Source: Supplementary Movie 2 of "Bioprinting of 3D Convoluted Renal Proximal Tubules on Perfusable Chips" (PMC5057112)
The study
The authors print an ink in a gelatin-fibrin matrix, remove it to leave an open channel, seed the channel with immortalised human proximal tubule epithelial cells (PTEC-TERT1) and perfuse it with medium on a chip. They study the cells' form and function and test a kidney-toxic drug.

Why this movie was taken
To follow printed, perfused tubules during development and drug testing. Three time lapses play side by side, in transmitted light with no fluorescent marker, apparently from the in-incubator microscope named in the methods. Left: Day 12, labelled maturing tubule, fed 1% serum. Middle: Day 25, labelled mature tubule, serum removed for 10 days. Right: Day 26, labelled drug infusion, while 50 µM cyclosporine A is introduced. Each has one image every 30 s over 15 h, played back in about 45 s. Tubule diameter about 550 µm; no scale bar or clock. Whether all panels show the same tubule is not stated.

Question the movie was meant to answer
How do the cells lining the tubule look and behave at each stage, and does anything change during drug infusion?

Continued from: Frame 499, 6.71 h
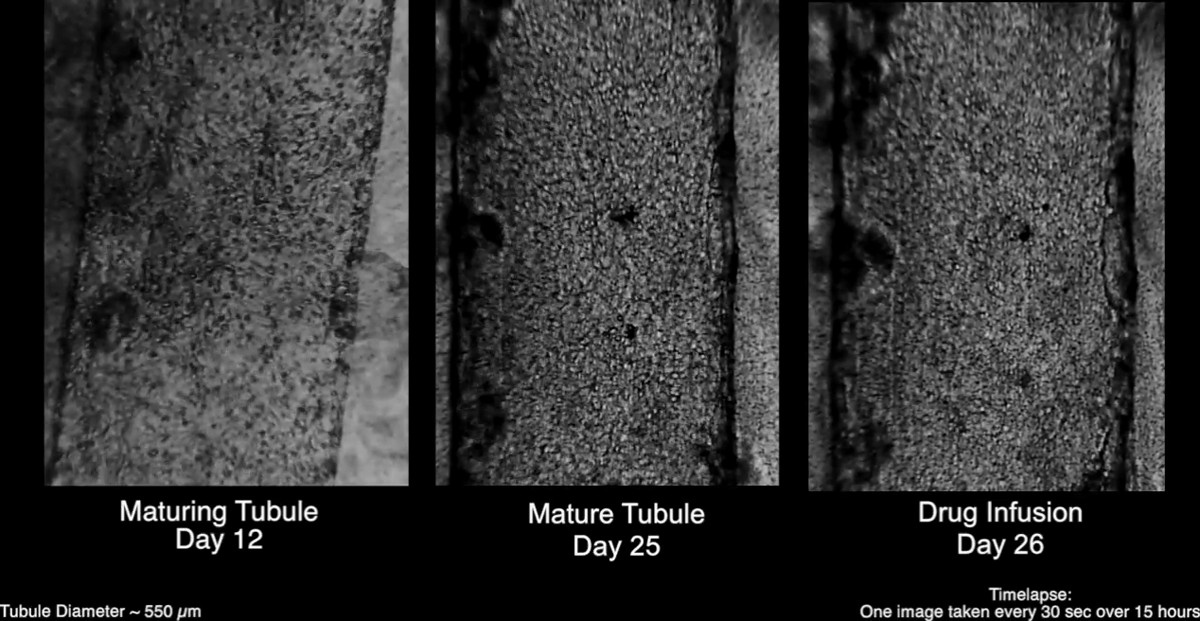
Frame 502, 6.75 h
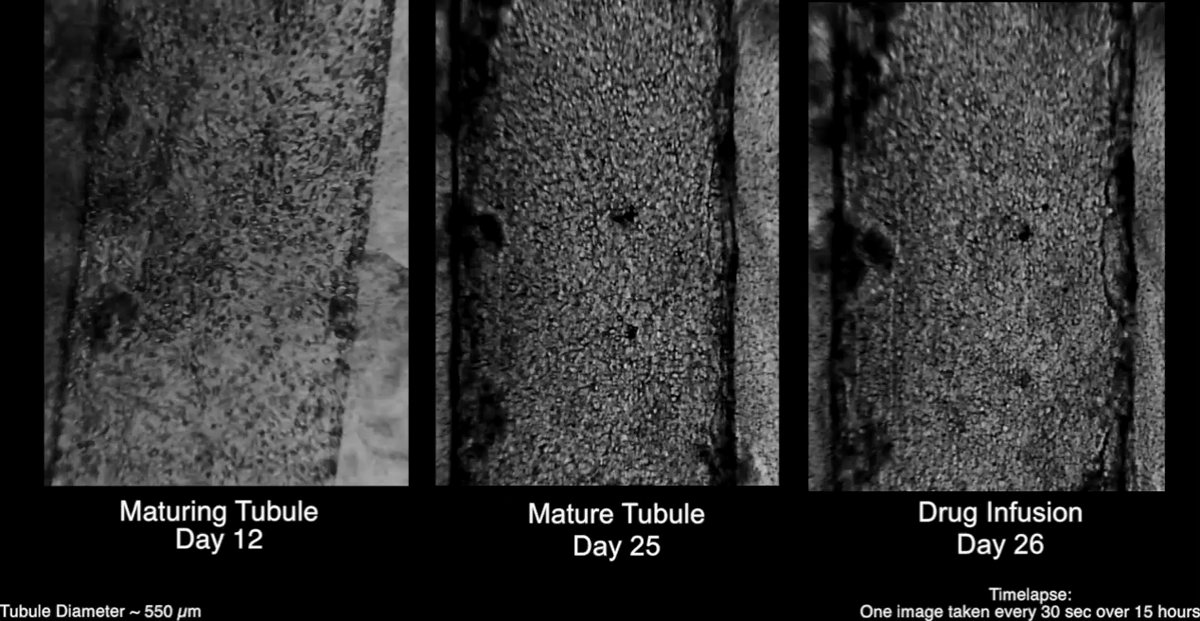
None of the three epithelia visibly reorganises in these two to three minutes, too short for even a cell crawling at 20 µm per hour to move a full micrometre. In the maturing day 12 lining, the wall clump and the dark mid-lining column stay put; cell outlines change in sharpness across all three panels at once, so this is a refresh of the recorded image and says nothing about the cells.

The day 25 cells keep their packing, and both dark bodies hold their positions, though so short a stretch can't distinguish attachment from slow creeping. The cyclosporine-exposed lining remains continuous, and the space behind its inner wall line doesn't widen, giving no new sign of lifting or shedding.

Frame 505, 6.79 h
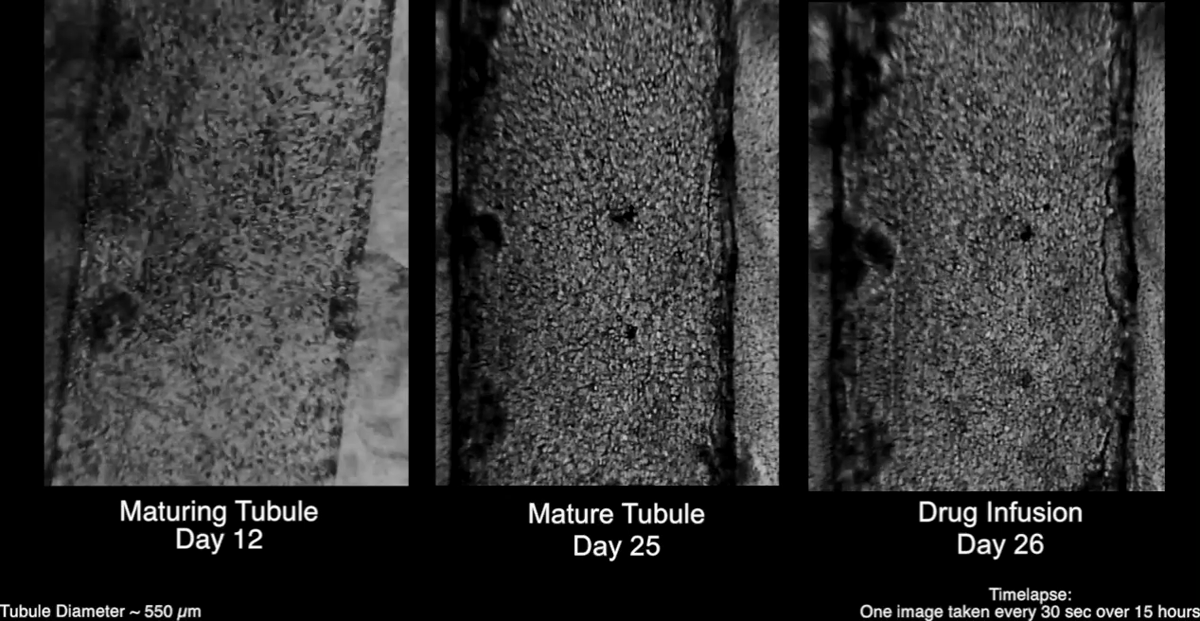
The cyclosporine-exposed epithelium shifts sideways as a unit, and none of the three linings reorganises in these two to three minutes. The fixed clump and its small neighbour step together by a few micrometres toward the inner-lined wall, in the series of such shifts this tubule makes about every 13 minutes. The lining moves more than that wall, and the opposite wall barely moves, so slight flexing of the soft gel, probably with perfusion pressure, or a cyclic focus change fits better than stage drift. The sheet stays continuous, and the space behind the inner wall line doesn't widen, so there is no new sign of lifting from the gel.

In the maturing day 12 lining, the elongated profiles, the rounder cells among them, the mid-lining column and the clumps at both walls keep their arrangement. Its migration is too slow to register in this time. The day 25 cells also keep their packing around both dark bodies. This stillness says nothing about transport, junctional tightness or early drug stress inside the cells.

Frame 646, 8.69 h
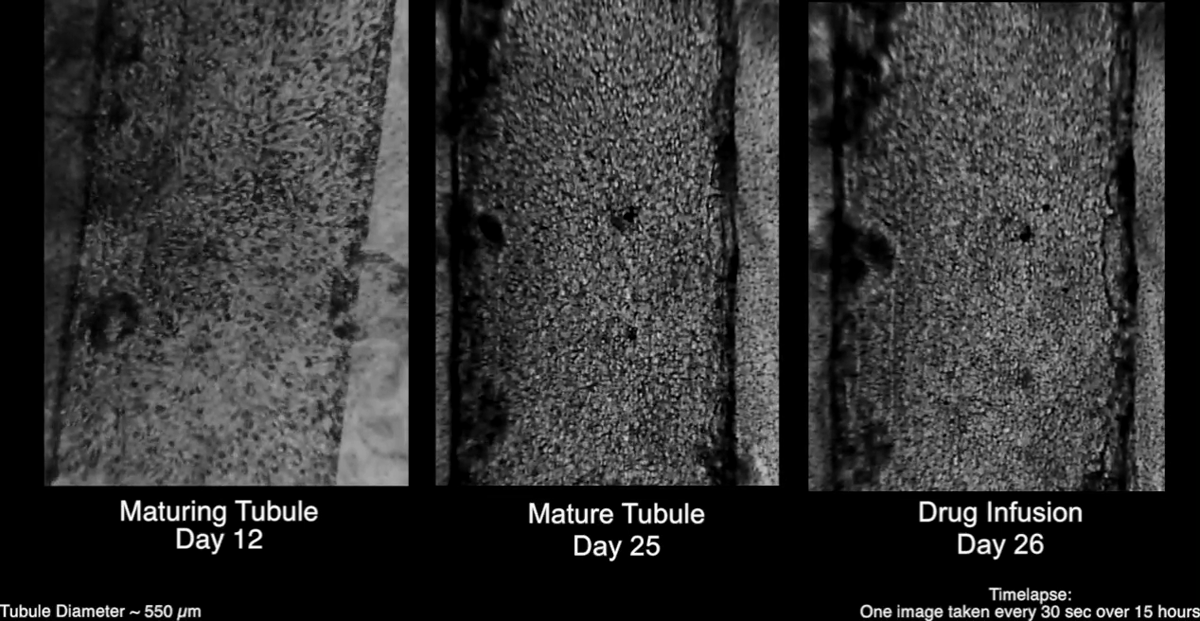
The maturing day 12 epithelium keeps migrating, while the older linings stay packed. Its dark profiles move a median of 7 to 8 µm in an hour, the fastest tenth about 20 µm, against less than 1 µm in the older linings. The clumps along its walls change less than the cells around them. The near-wall clump remains a dark arch around a paler centre, its form since the start, with the centre slightly paler from about 7 h; a lumen can't be inferred. At the end of the far-wall clump a small rounded dark body becomes distinct, probably cells of a multilayered pile moving apart.

At day 25, the leading loose body no longer advances relative to its fixed neighbour, but still flicks backward about every 15 minutes and returns. It is therefore probably tethered at one point, not spread firmly on the epithelium. The mid-lining clump begins to extend a fainter lobe toward the near wall.

The cyclosporine-exposed cells remain continuous, their clump keeps its place apart from the recurring sideways shifts, and the inner wall line doesn't widen. Nearly 9 h into this recording, no gross detachment is visible, though barrier or metabolic injury can't be judged.

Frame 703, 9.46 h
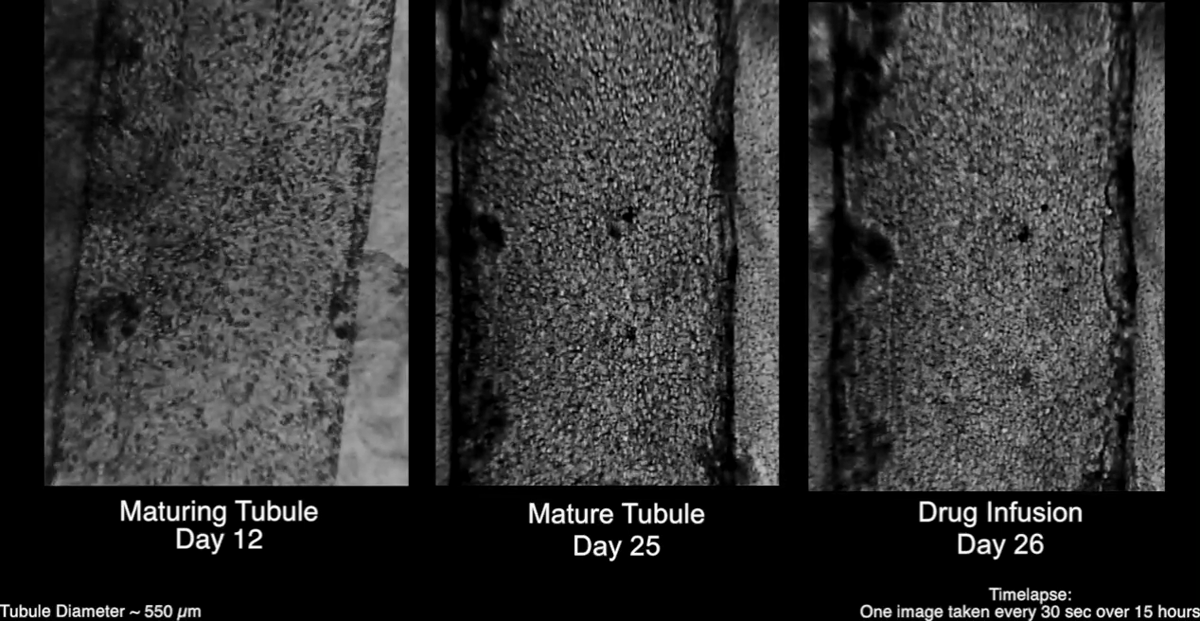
The mature day 25 lining keeps its packing while the dark clump at mid-lining separates into two lobes. The smaller now lies about 30 µm nearer the near wall and 30 µm farther along the tubule, in the direction the earlier loose bodies took. The other dark body farther along holds its position, so stage drift cannot explain the separation. The clump is probably an aggregate of shed or piled-up cells coming apart on the apical surface as cell contacts weaken; the shared direction favours flow, though crawling remains possible. No gap opens beneath it.

In the maturing day 12 lining, dark profiles move a median of about 6 µm in three quarters of an hour, against 1 µm or less in the older linings, so migration continues. Some crowded, elongated profiles give way to more separate, rounder ones, though the rounding may be partly focus. The near-wall clump's pale centre narrows somewhat but stays open.

The cyclosporine-exposed epithelium stays continuous, its dark bodies keep their places among the cells, and the space behind the inner wall line doesn't widen, so visible loosening is again seen without drug rather than with it.

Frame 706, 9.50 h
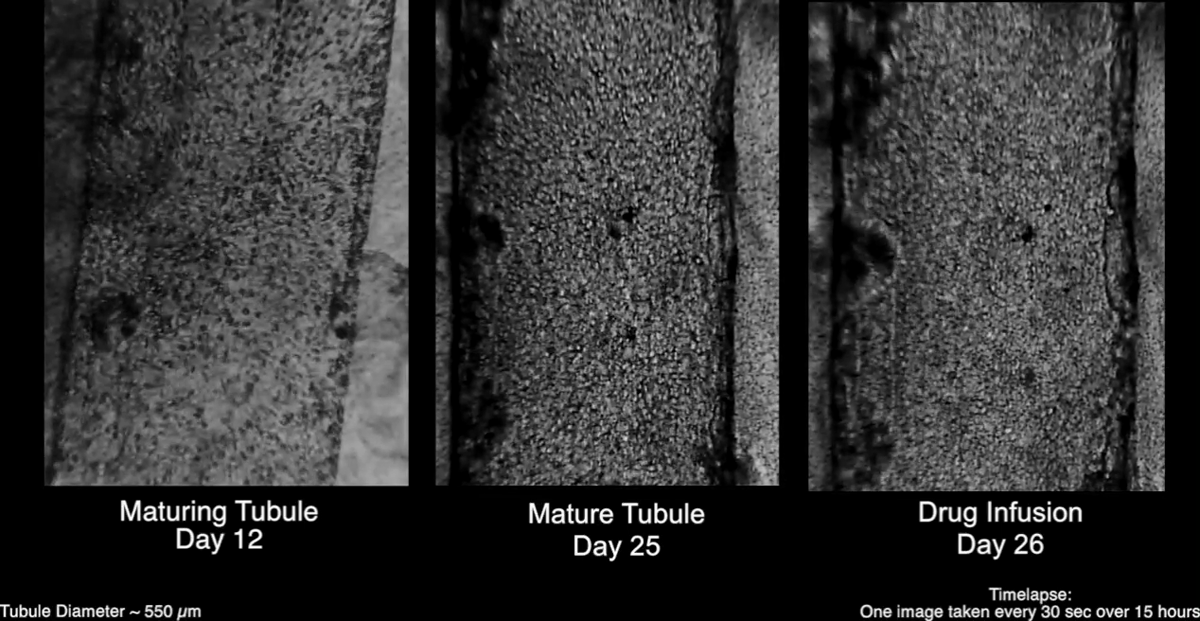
The cyclosporine-exposed epithelium shifts sideways as a unit rather than rearranging. Its mid-lining clump and the clump's small neighbour step about 6 µm toward the inner-lined wall within a minute or so, keeping their spacing. Crawling cells would need far longer and wouldn't move in such lockstep. This is one of a series: the lining has jumped this way and relaxed back about every 13 minutes for hours. The inner-lined wall moves about half as far and the opposite wall hardly at all, so stage drift doesn't explain it. Flexing of the soft gel under a repeating pressure pulse, perhaps from the perfusion, fits the regular timing and the loose body's earlier leap during one such shift; a cyclic focus change can't be excluded. The drug is an unlikely cause, and the sheet remains continuous, with no clear widening behind the inner wall line.

At day 25, the two lobes of the loosened clump stay apart without separating further, and the packed cells around them don't visibly move. The day 12 layer also keeps its arrangement, as expected over two to three minutes.

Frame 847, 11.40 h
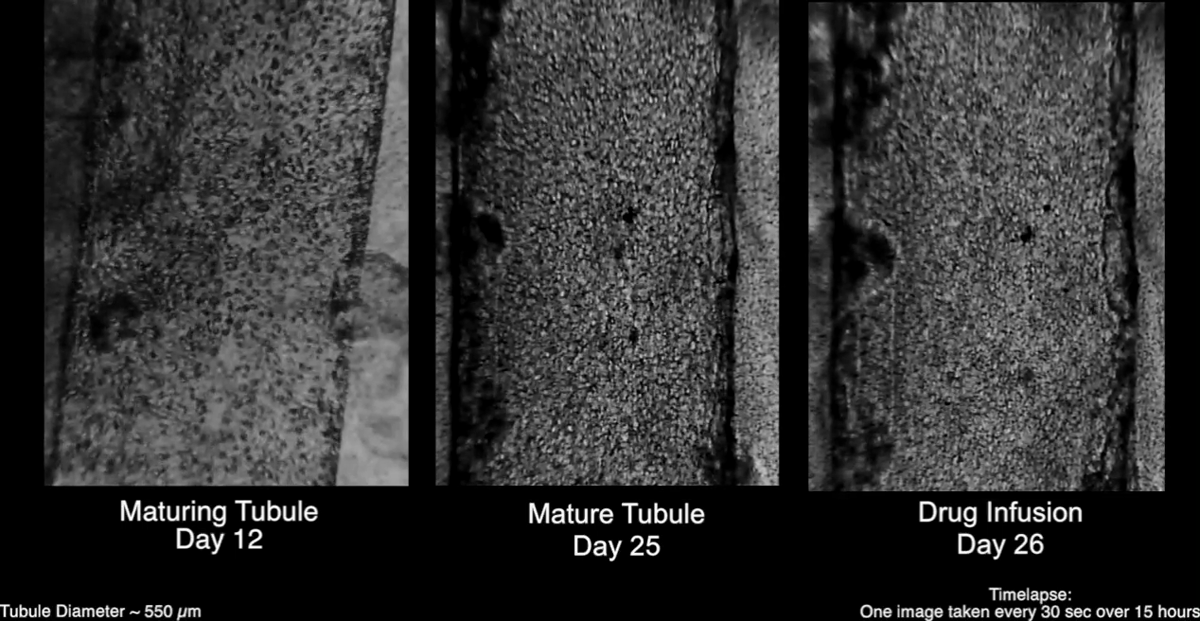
The mature day 25 lining stays packed while a piece of the loosened mid-lining clump travels over it. The smaller lobe first drawn toward the near wall now moves about 40 to 45 µm along the tubule, toward the second dark body, while its partner and that body barely shift. Its gradual pace, about 20 to 25 µm per hour, suits a crawling cell or a weakly attached shed cell nudged by perfusion. It heads the way every earlier loose body went, on both older linings, which favours flow. No gap opens where it left.

In the day 12 lining, cells keep migrating, by a median of about 7.5 µm in an hour. Rounder, separate dark cells are prominent between the wall clumps, and their number there doesn't fall, so the layer is exchanging neighbours without thinning visibly.

The cyclosporine-exposed sheet remains continuous, apart from its repeated sideways shifts, and the inner wall line doesn't widen. The body lodged at that wall stays dark and in place, while a small body slips about 60 µm along the tubule beside the wall near 11.1 to 11.4 h, in the usual direction. One slipping body is no sign of mass shedding.

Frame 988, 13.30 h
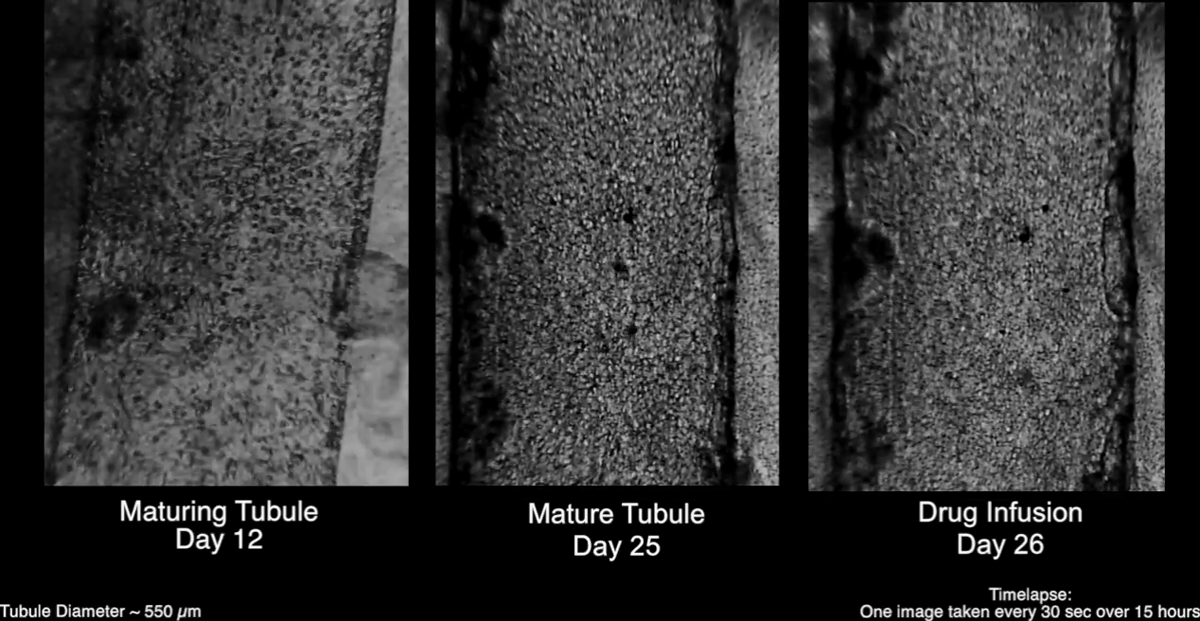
The mature day 25 lining stays packed while the loosened lobe keeps moving along its surface in fits. It creeps only about 8 µm in the first hour and a half, then advances faster from about 13 h, some 25 µm in all, and becomes more compact and distinct, while its former partner barely moves. The second dark body holds its place until the final minutes, then sits roughly 13 µm back toward the lobe. This matches the brief backward flicks it made between 5.8 and 8.5 h, from which it returned each time, so it reads as a tethered body swinging in a momentary change of flow and is no argument against perfusion as the driver.

In the day 12 lining, cells keep exchanging places at a median of about 7 µm in an hour, with elongated profiles near 13 h. Their number between the wall clumps hardly changes, so no clearing or thinning of the layer is supported.

The cyclosporine-exposed sheet stays continuous over 13 h into the recording, its mid-lining clump and small neighbour move only with the whole lining, and the inner wall line shows no clear inward movement. No gross detachment is visible; leakiness can't be judged.

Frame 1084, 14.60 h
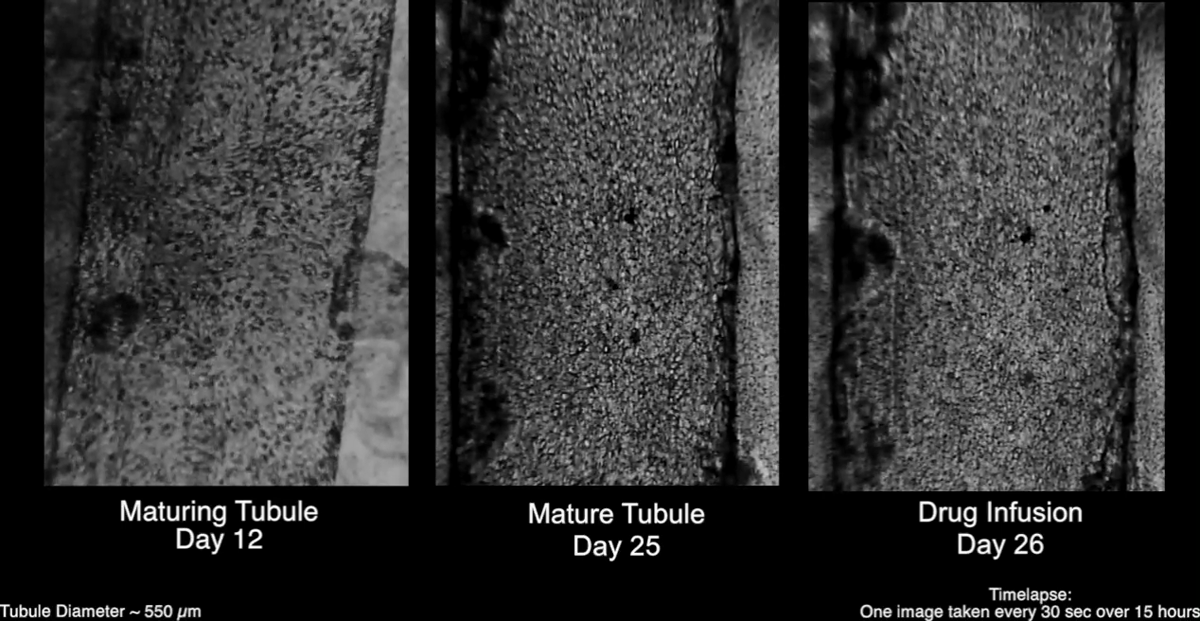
The mature day 25 lining stays packed while the loosened lobe moves on along the tubule. It covers about 35 to 40 µm in 1.3 h, partly in a step just after 13.3 h, stretching and veering toward the near wall. The second body returns to its old place within about two minutes of its backward flick and stays there, apart from further flicks, so it makes no net progress. The fixed clump barely shifts, so drift doesn't explain the lobe's movement. Stepwise travel in one direction, with a neighbour that only swings, fits weakly held shed cells in perfused medium better than crawling, though an adherent cell can't be excluded.

In the day 12 lining, cells still change arrangement by a median of about 7 µm in an hour. The near-wall clump looks somewhat rounder near 14 h but remains a dark arch with a paler centre, so compaction isn't established.

The cyclosporine-exposed sheet remains continuous, its clump and neighbour shift only together, and the inner wall line doesn't clearly widen. Near the recording's end, no gross detachment is visible, which doesn't exclude barrier or metabolic injury.

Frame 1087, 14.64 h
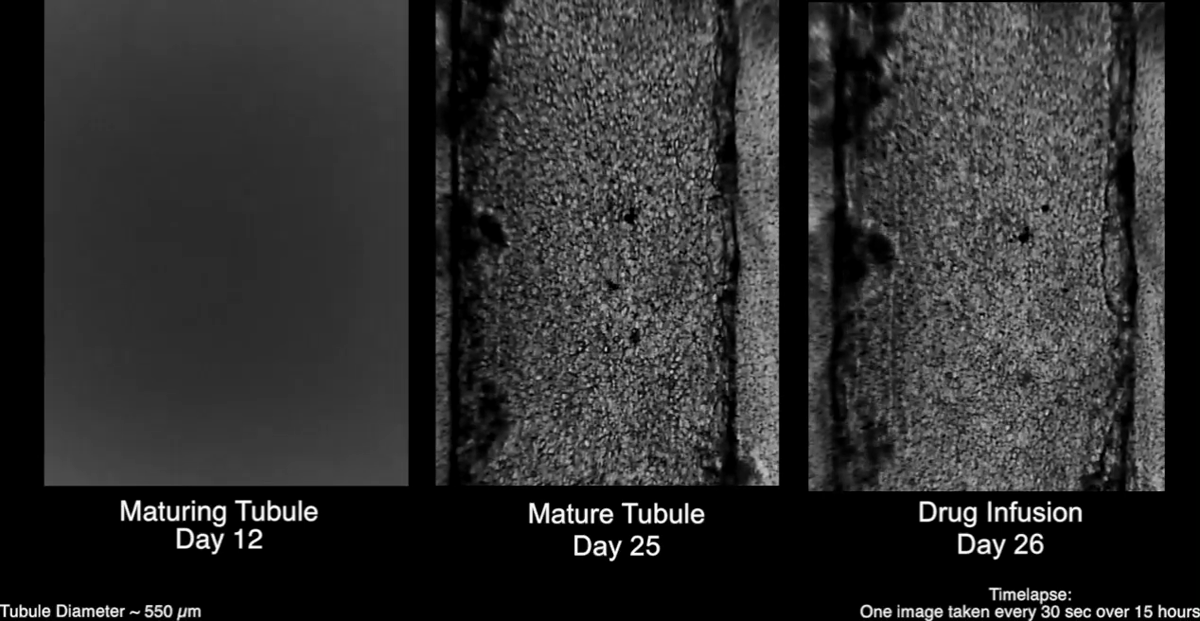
The day 12 cells leave no trace in this image, because their view is a featureless grey. Cells, wall clumps, tubule wall and surrounding gel are all missing together within about two and a half minutes. Epithelial death or detachment would leave debris, the wall and the gel behind, so this is almost certainly lost imaging and says nothing about cell health or about whether the layer is still in place.

The day 25 epithelium keeps its packing, and its loose bodies make no movement clearly beyond frame-to-frame variation.

In the cyclosporine-exposed lining, the mid-lining clump and its neighbour step together by a few micrometres away from the inner-lined wall, which moves less. This is the return stroke of the sideways shifts that recur about every 13 minutes, and it favours reversible flexing of the gel or a cyclic focus change over crawling. The sheet remains continuous, with no new lifting.

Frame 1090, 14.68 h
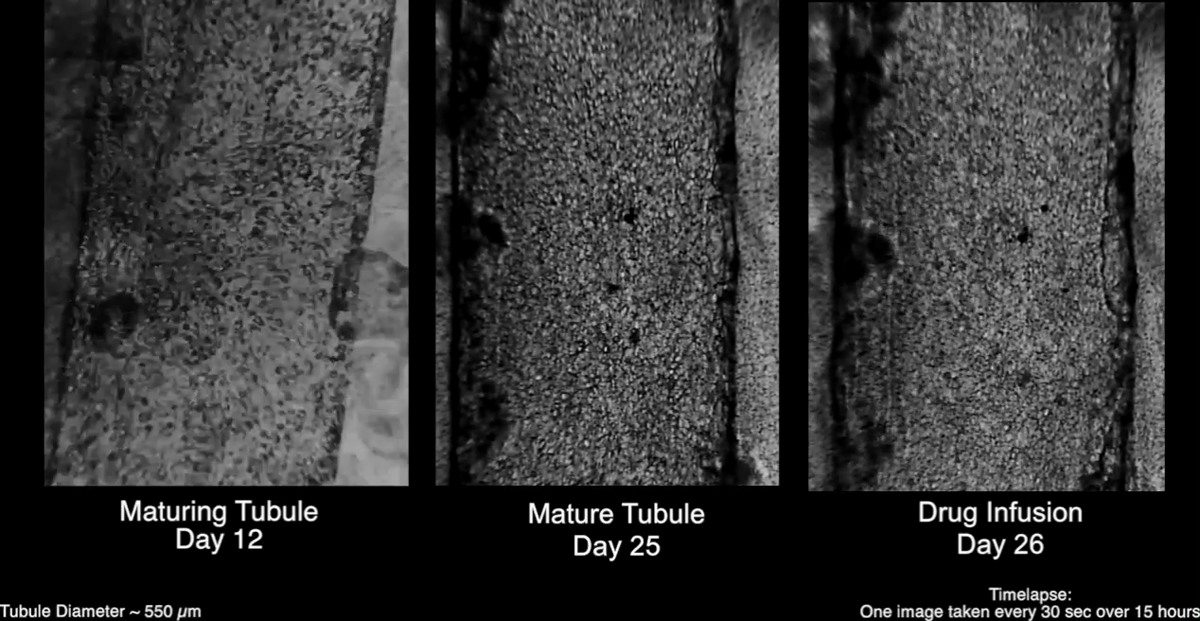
The day 12 epithelium is still in place. Its lining, both tubule walls, the near-wall clump and the far-wall band with the small dark body at its end all reappear together, within about a minute and a half of the blank image. Cells could not vanish and re-form a layer that fast, so the gap was a brief imaging dropout, and the return of familiar landmarks argues against the chip having been moved away.

The layer still mixes rounder, separate dark cells with elongated profiles, as a loosely packed, probably motile serum-fed lining would. The near-wall clump stays attached, though its paler interior can't be separated from focus or exposure after the dropout.

The day 25 cells and the cyclosporine-exposed sheet show no visible rearrangement over these two to three minutes, too short for crawling to register. The drug-exposed lining shows no new gap or lifting.

